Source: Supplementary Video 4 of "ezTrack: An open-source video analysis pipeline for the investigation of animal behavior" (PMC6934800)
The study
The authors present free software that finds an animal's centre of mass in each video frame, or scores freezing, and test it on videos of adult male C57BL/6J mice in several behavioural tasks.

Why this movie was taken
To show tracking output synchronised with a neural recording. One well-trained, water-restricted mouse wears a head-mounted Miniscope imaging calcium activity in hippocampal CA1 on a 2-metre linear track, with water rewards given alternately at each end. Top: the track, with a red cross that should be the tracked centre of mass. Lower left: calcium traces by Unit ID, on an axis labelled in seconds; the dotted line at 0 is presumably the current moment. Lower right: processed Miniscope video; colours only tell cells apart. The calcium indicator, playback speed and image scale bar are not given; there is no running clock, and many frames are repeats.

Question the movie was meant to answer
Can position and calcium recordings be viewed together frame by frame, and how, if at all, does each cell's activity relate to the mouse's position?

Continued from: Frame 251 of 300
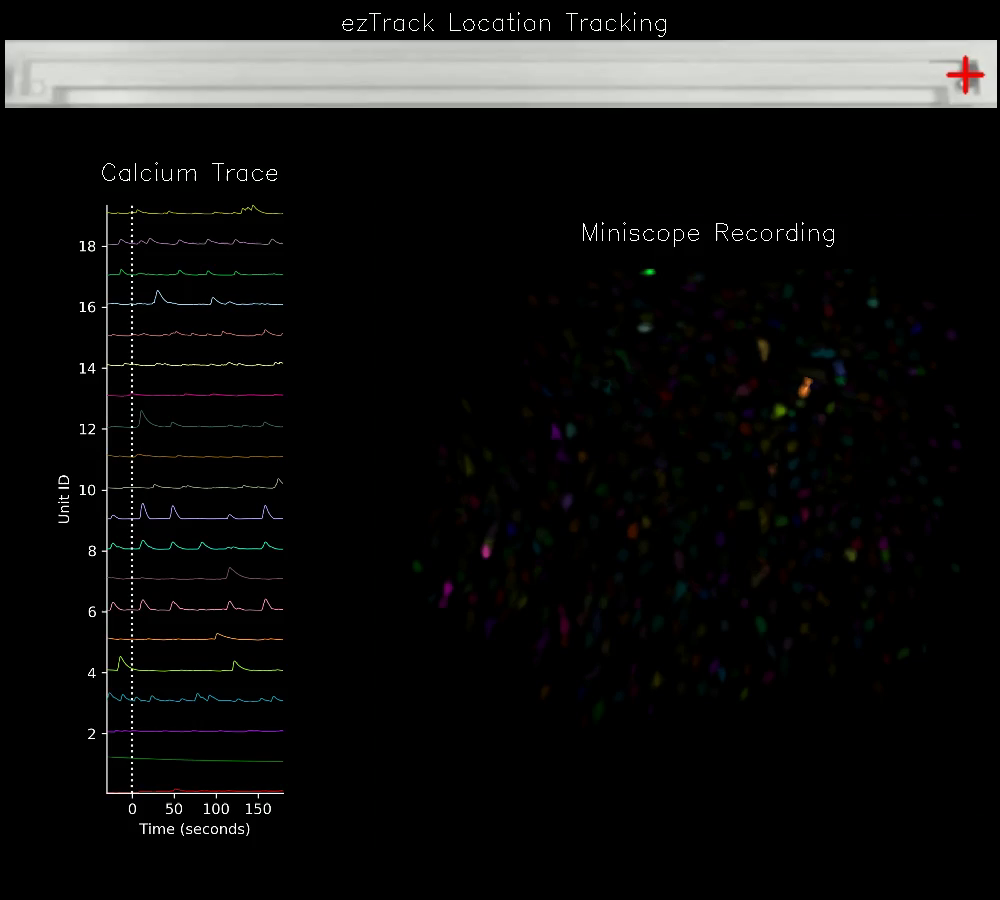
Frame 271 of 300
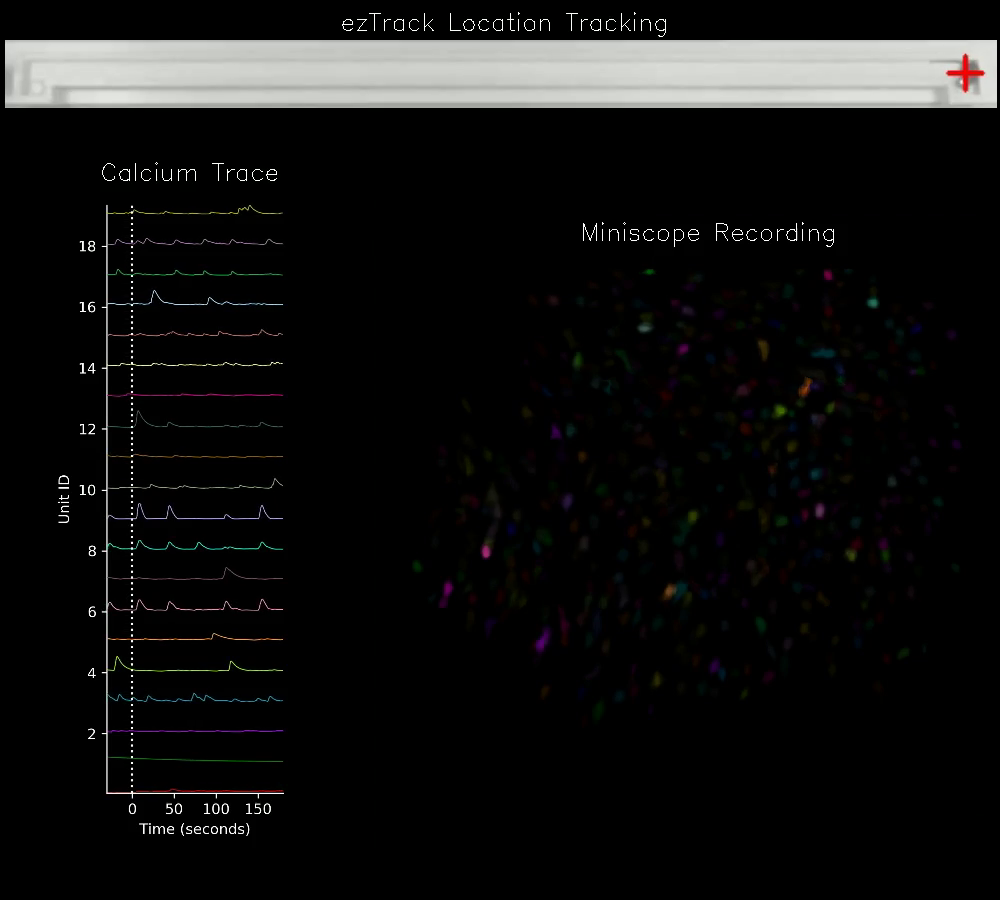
The mouse is still parked at its original reward end, and after a quiet spell CA1 adds another scattered group of cells. Its centre of mass moves less than 1 cm, the body stays across the track with the head at the side wall, and the tail still trails back, so this remains part of the stop.

For the first third or so, the ensemble barely changes. Then, within a few frames, a cell high in the field, a neighbouring pair low down and a pale cell on one side brighten, while another near the upper edge strengthens. A lower cell becomes bright only later, with a faint one higher up. Most of these cells are not new: about three-quarters of those detected also came on during the last part of the outbound run, as the mouse neared the opposite end. They now fire with the mouse still, nearly the whole track away, so position cannot be what they share. Reward-related timing, elapsed time or an internally generated sequence could be, unless the neural and behaviour videos are out of step. The upper-margin and arrival cells dim, probably through calcium clearance.

Units 6, 8 and 9 stay quiet, with rises now about 5 axis units ahead.

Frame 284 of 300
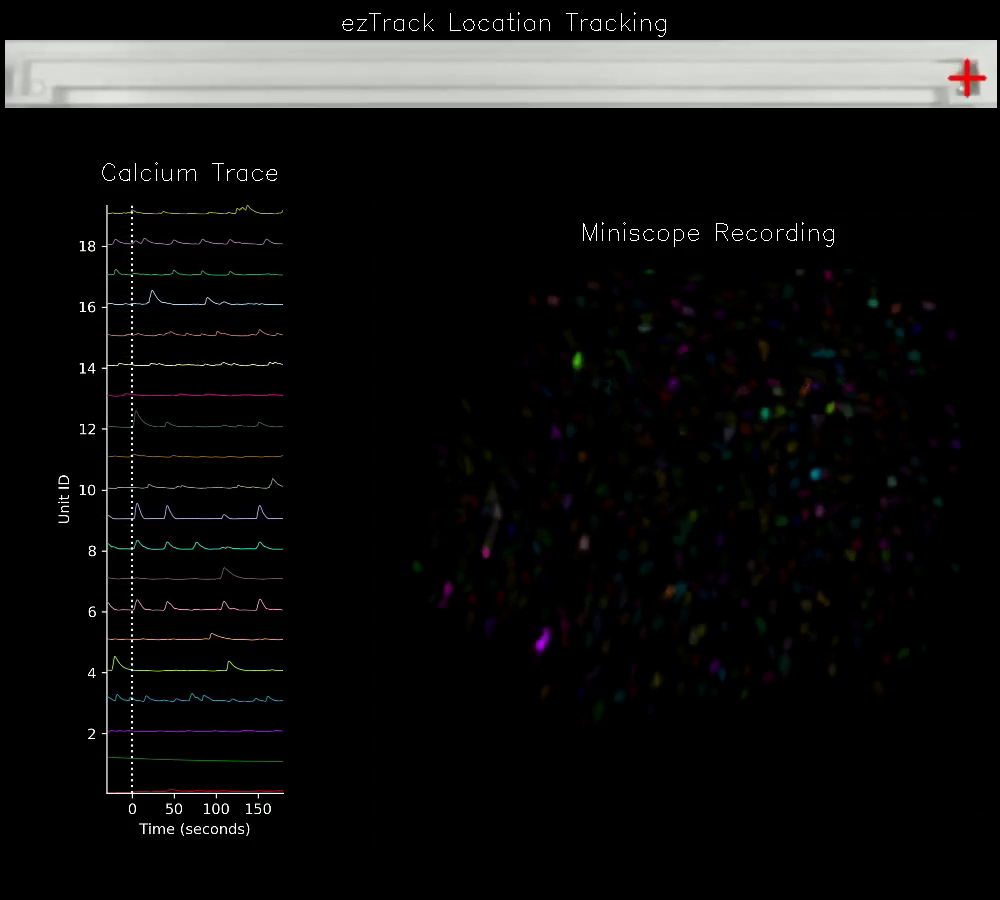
The mouse is still at its original reward end, but its body is shifting, and CA1 recruits a large group of cells in close succession. The centre of mass moves only about 1 cm, mostly across the track, farther toward the side wall where the head is; the tail still trails back, so no turn has begun.

About twenty widely separated cells brighten, most of them early in the interval, and the lower cell that lit late in the previous group strengthens with them. They stay bright, while several cells from the previous group fade, probably through calcium clearance. About three-quarters of these cells are the ones that came on as the mouse braked into the far end and just after it stopped there, and they follow the cells of the final outbound approach as they did then. The order is therefore repeating, at about the original pace, in a mouse that is not running. That is much slower than the time-compressed replay described for resting hippocampus. A sequence tied to reward or elapsed time could do this; a fixed place field cannot. A mismatch between the neural and behaviour videos would also produce it.

Units 6, 8 and 9 remain low, their rises now only about 2 axis units ahead, with unit 12 about to rise slightly before them.

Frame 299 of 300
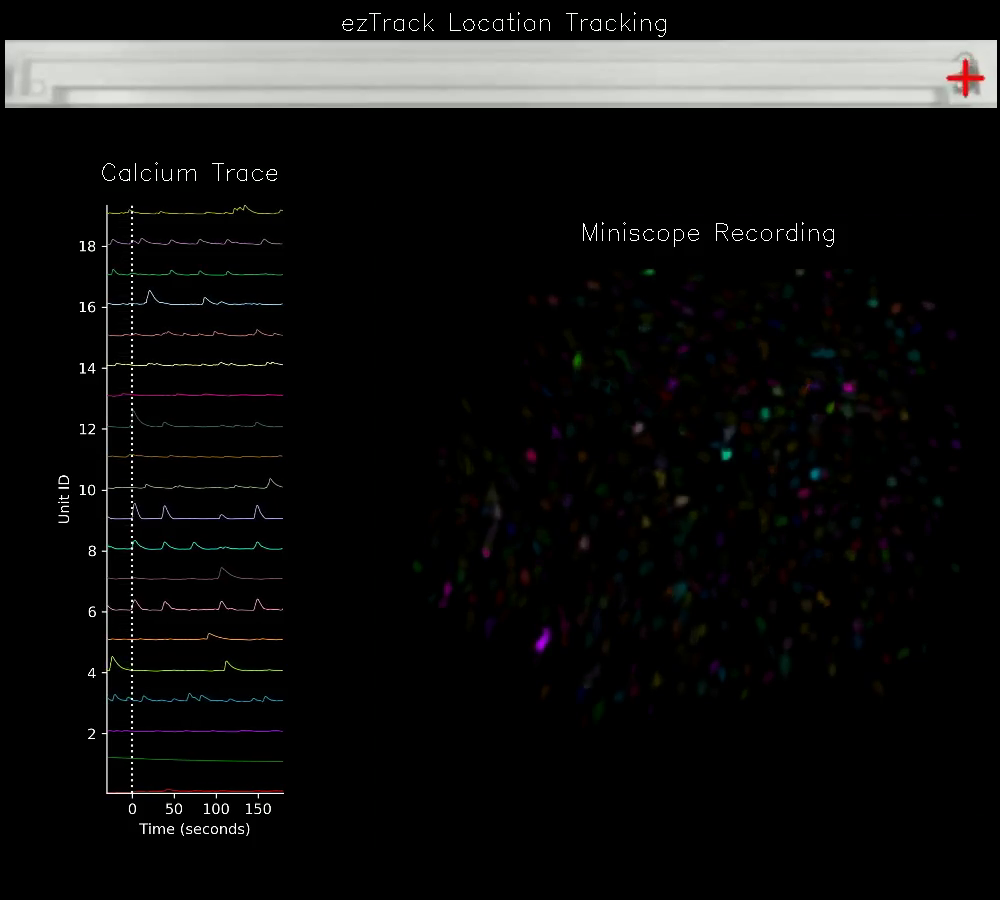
The mouse is still at its original reward end, and CA1 switches on a group of cells it used during the far-end stop. Its centre of mass shifts by less than 1 cm, but the tail now curls beside the body, perhaps as a turn begins; no departure follows.

A cell high in the field strengthens first, a central cell then becomes one of the brightest, and several scattered cells join almost together at the end. At least six of these last cells belong to the near-joint burst at the far end, so the same group is recruited at both stops, a full track length apart. Meanwhile a cell from an earlier burst dims, probably through calcium clearance. Reward, a phase of the stop or elapsed time could drive this; changing position cannot.

Units 6, 8 and 9 rise with the group, as they did at the far end, and are at the foot of their transients; unit 12 started earlier and is already well up. This burst follows arrival after about three times the far-end delay, but again follows the arrival-linked set by a similar interval. That suggests a position within an ongoing sequence rather than arrival or one place field. The repeat comes about 35 axis units after the first, and one round trip cannot show what sets that interval.

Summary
A thirsty mouse shuttles between water sites while CA1 pyramidal cells switch on in sequence. From other work, place cells combine CA3 and entorhinal input to fire in restricted places, often in one running direction. Firing admits calcium, and the indicator outlasts it, so onsets are more informative than brightness.

The mouse turned at one end and left around frame 27, crossed mid-track near frame 65 and braked by frame 106. It paused with its head at the side wall, turned by frame 153, ran back, stopped around frame 237 and stayed to frame 299. The movie spans roughly 60 axis units, whose equivalence to real seconds is uncertain.

Scattered cells brightened throughout both runs and both stops while others faded. Onsets were mostly spaced, with dense clusters at mid-track outbound (frames 59–67), early in the far-end stop (122–130) and in the second stop (271–279). Unit 4 rose on the return departure; units 6, 8 and 9 rose during each stop.

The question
Partly. Position and calcium activity can be viewed together. Imaged cells sharing a trace's identity colour and time course brighten when that trace rises at the dotted line, so traces and imaging agree. Nothing checks the neural recording against the behaviour video.

How each cell relates to position remains unresolved. Spaced onsets at steady pace (frames 36–57 outbound, 181–198 return) fit successive place fields, but also time or distance since reward. Against simple place tuning, much of the ensemble repeats in order about 172 frames (35 axis units) later, when the mouse is elsewhere: most cells of the outbound approach and far-end stop (about frames 77–129) return at frames 251–299, with the mouse parked at the opposite end. Either these cells follow reward, time or an internal sequence, or the two videos are out of step. One round trip cannot decide.

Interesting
1. The repeated sequence is clear (high confidence), its cause is not. CA1 cells that keep a fixed relation to reward are known (PMC12229899) and could recur at both ends, but here cells of a run recur during a stop, which is harder to explain. Hardware timestamps for both cameras should be checked first; many laps with varied delays would then separate time, reward and place.

2. Units 6, 8 and 9 rose in both stops (frames 121–137 and 294–299), together with at least six other cells, at quite different delays after arrival. Matching their traces to imaged cells suggests three separate cells, not one shared signal. I am moderately confident that arrival alone is not the trigger. Lick sensors, head tracking and omitted rewards would test drinking against sequence position.

3. Unit 4 rose while leaving the far end (frames 160–183) but stayed essentially quiet when the mouse crossed the same stretch outbound. This suggests sensitivity to direction or departure, with low confidence from one event. Its next peak, about 135 units later, suggests it skips trips. Many laps would test direction and reliability.

